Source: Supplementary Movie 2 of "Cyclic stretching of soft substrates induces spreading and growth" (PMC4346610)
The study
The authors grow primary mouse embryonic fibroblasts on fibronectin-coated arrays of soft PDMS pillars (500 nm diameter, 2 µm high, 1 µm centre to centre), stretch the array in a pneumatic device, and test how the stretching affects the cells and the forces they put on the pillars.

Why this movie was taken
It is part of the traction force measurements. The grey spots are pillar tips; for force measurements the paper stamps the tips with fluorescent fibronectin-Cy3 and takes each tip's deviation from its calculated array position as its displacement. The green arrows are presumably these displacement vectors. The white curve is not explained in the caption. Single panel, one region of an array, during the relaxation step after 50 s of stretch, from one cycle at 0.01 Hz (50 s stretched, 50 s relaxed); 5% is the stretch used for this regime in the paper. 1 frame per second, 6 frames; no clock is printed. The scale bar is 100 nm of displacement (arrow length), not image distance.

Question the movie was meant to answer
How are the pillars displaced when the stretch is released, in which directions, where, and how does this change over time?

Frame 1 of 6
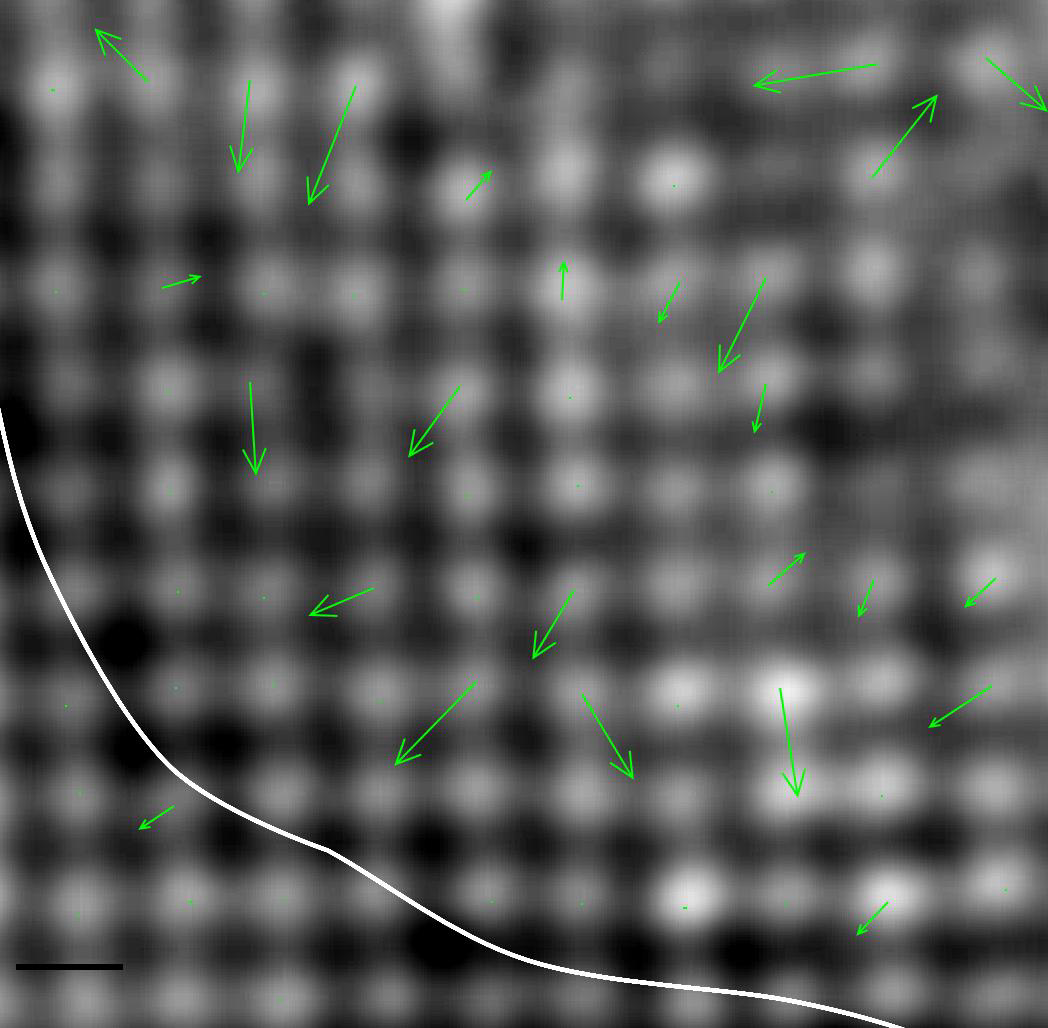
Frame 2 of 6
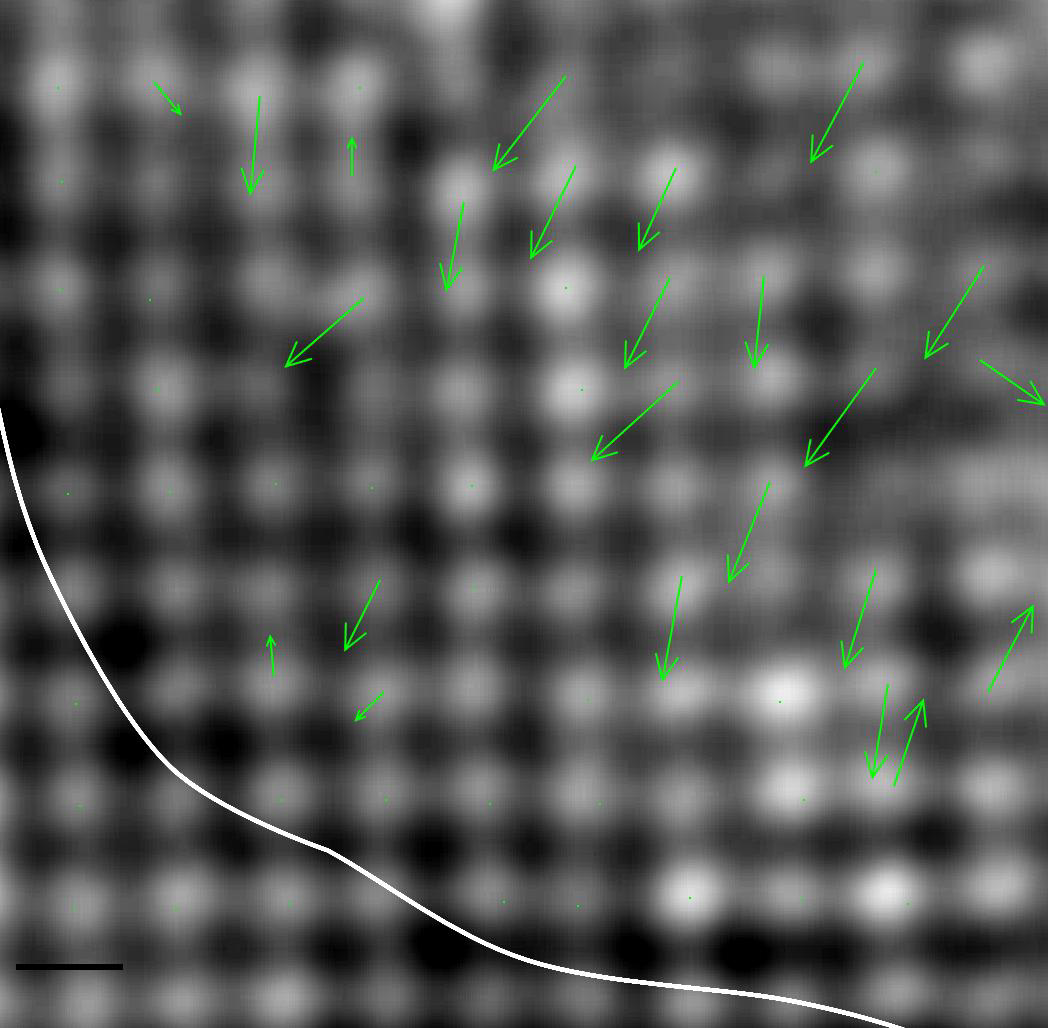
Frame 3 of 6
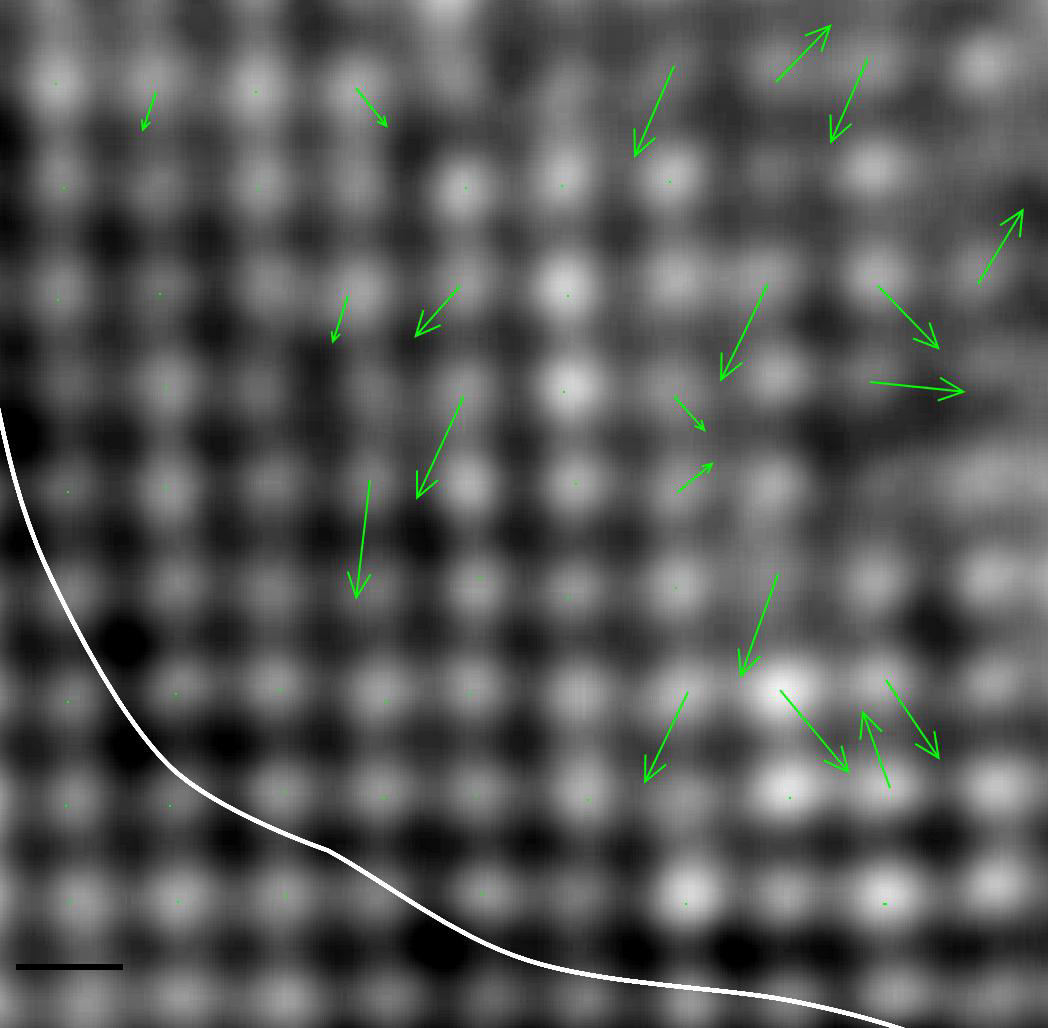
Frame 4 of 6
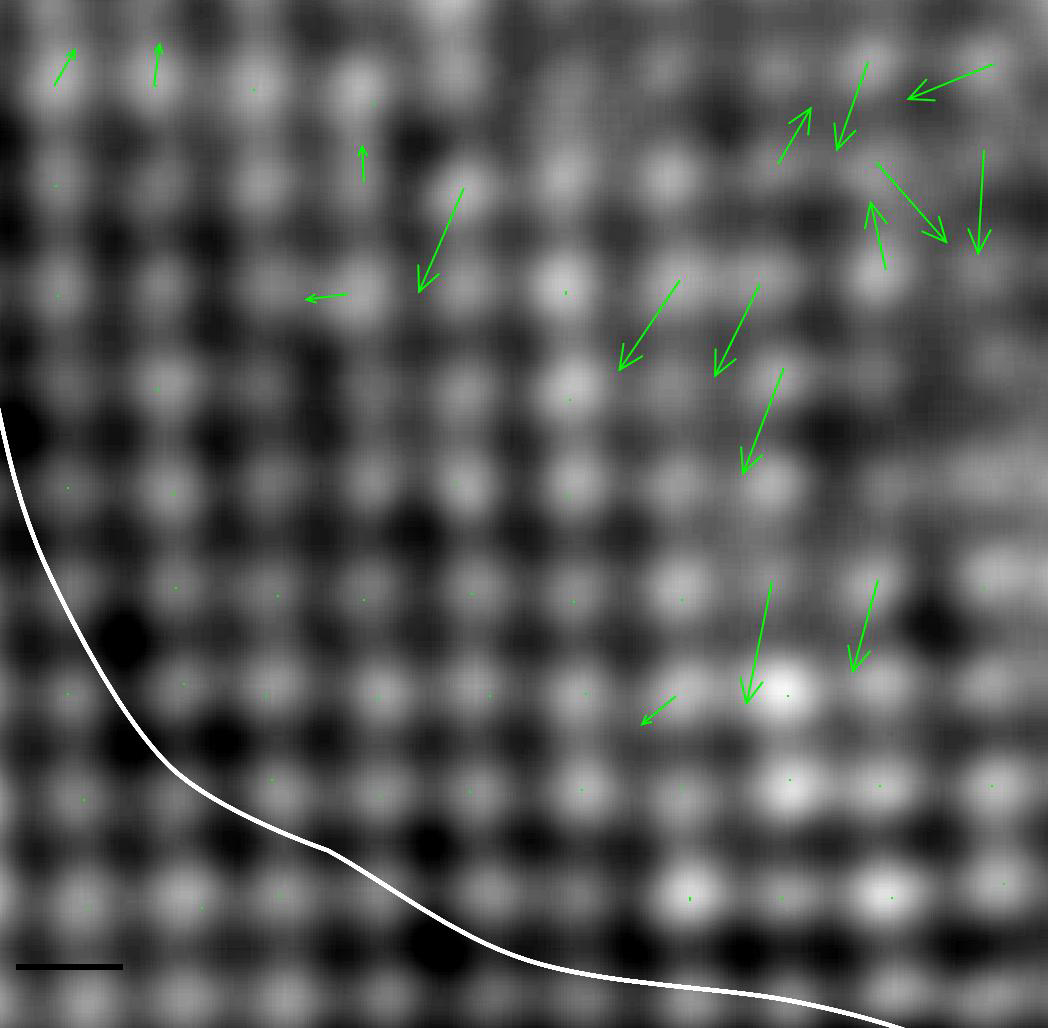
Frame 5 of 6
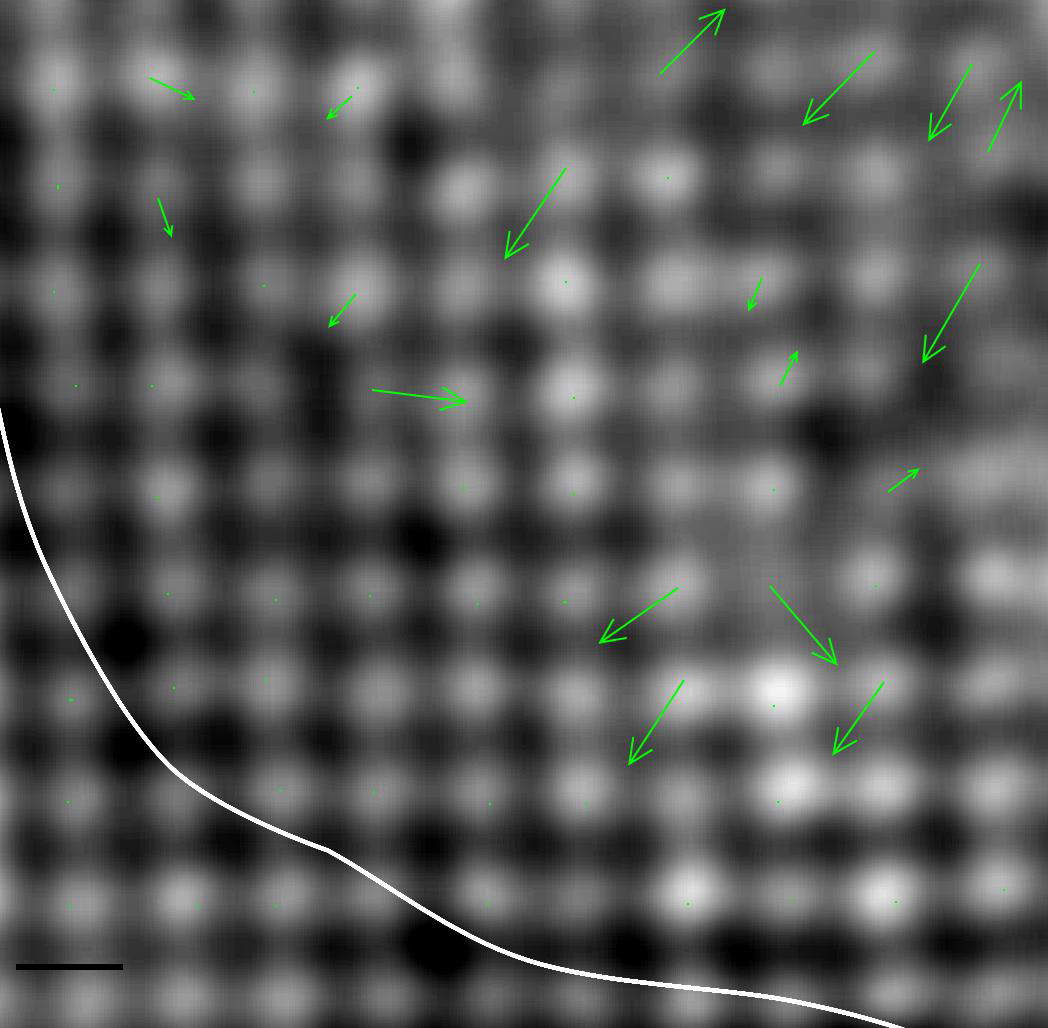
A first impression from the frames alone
A one-second burst of coordinated outward deflection during release. Seen: the vectors are mixed in frame 1, about four-fifths point toward the presumed margin in frame 2 at roughly 85-110 nm, and the order breaks up in frame 3. Established: steady myosin II traction normally bends pillars inward, and myosin-driven local contractions are slower than this. Inference: an actin network adapted to the stretched length could be briefly compressed by the shortening substrate and push its adhesions outward before it slips or buckles. This would be a compressive role for a network usually treated as purely tensile. A regional error in the array fit predicts the same picture.

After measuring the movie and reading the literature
Outward arrows not matched by pillar movement
Arrows drawn on the movie point mostly towards the cell edge and add up to their largest outward total in frame 2, but under 69 of 80 long arrows the pillar spot moved less than half as far as the arrow says, so the movie does not show a real one-second push.

What is missing comes first: there is one release, one cell margin, no cell-free or drug control and no original pixels, so a burst cannot be tested for repetition. What can be tested is whether the pillar spots agree with the arrows drawn on them. Mostly they do not.

After release from 50 s of stretch, the reader saw mixed arrows, then a one-second outward burst in frame 2. The outward bias is there in the display: 85 of 114 arrows, and 37 of 53 pillars on average. It is not special to frame 2 in direction: 20/24 against 18/25 in frame 1 (p=0.50) and 15/20 in frame 3 (p=0.71). But one measurement speaks for the reader. The summed outward length peaks in frame 2 (1345 nm against 235-807 nm), more than expected if each pillar's arrows fell at random among frames (p=0.004; 0.023 for the best of six frames). The arrows therefore do have a frame-2 maximum, largely of number and length.

The spots should then move. At about 101 px per µm, a long arrow means about 9 px. Under 69 of 80 long arrows the spot moved less than half of that; in frame 2, 17 of 20. Shifts put in artificially were recovered in 62 of 70 cases. Where the same pillar's arrow changed, 28 of 32 changes lacked matching motion, although 30 of 32 injected changes were found. Not every number agrees: spots moved weakly along the arrows in frames 4 and 5, centroids gave 2.9±1.0 px in frame 2, and about three in ten pillars deviate from the fitted lattice by more than half the arrow.

Seen, then: changing arrows over nearly stationary spots, in this one movie. Inferred: error in centroids, array coordinates or drawing. Which step is at fault is untested. An actin network that pushes and then buckles is also untested, and a 5% release is far below the compression said to buckle stress fibres.

The wider idea is the authors' own. They report about 120 nm of outward displacement on relaxation, cite this movie, and propose compressive stress in stretch-rigidified endoplasm (Fig. 3b; Supplementary Fig. 7). They describe no one-second event, and give no single-tip localisation error. The opened papers on release report a drop of traction. My result does not refute their 12-cell data; it says that this movie cannot carry a claim about one-second dynamics.

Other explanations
1) Steady or decaying outward load, as the authors propose. For: outward bias in every frame and in 37/53 pillars, falling arrow count, Fig. 3b and Supplementary Fig. 7. Against, in this movie: median lattice deviation along arrows 1.9 or -0.5 px, not 9.4. Untested: cell-free and drug controls. About 15% as the main source of these arrows. 
2) Regional or frame-wise error of the authors' reference array: one form of the best explanation. For: outward long arrows centre near -110 degrees and follow the local normal weakly (r=0.19, partial curve); it could give a real frame-2 maximum in the display without spot motion. Untested: their array coordinates are not available. 
3) Brief actin compression in frame 2 (the reader). For: outward total p=0.004; centroid motion 2.9±1.0 px. Against: registration 0.5±0.9 of 9.7 px, 3/20 above half; upper-right field moved 0.4 px median from F1 to F2. PMC9101353 notes that stress fibre buckling needs about 26% compression in under 5 s, so buckling after a 5% release has no support. About 7%. 
4) Substrate still shortening in the clip. Against: pitch constant within about 0.3%, whereas Supplementary Fig. 2b shows that 5% stretch is measurable as a pitch change. Not excluded if frames were rescaled.

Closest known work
PMC4346610 (opened): nearest; same movie, same outward direction and compressive explanation. Left as new: only the claim of a one-second maximum, which the spots do not support. PMC6299284 (opened at passages): fibroblasts stretched and released; sharp force drop at release; the passages read do not report outward pushing. PMC2675060 (opened at passages): prompt loss of traction after transient stretch-unstretch, slow recovery; no outward push in the passages read. PMC9101353 (opened at passages): RPE-1 stress fibres respond elastically to compression, then relax over about 300 s, with no buckling seen; no pillars, first image 10-50 s after the strain. PMC2917357 (abstract only): fluidisation after transient stretch. Searches returned no paper on a second-scale outward burst.

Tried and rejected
My first statement that frame 2 is an ordinary draw: narrowed, because the outward total is above chance. My statement that frame-2 long arrows are clustered: withdrawn, nearest-neighbour distance 1.26 µm against 1.03-1.60 in other frames. Duplicate frames: rejected. Drift and pitch change: none seen. Spot centroids under arrows are noisy; main result therefore uses masked registration with injection. First margin detection missed the left part; redone. Green-dot detection was unreliable (159-408 per frame depending on threshold); dot results not used. Tail-vector slope of -0.5 hints at jitter of reference nodes, but the position test did not settle it. Scripts in checks crashed near the end and were rerun.

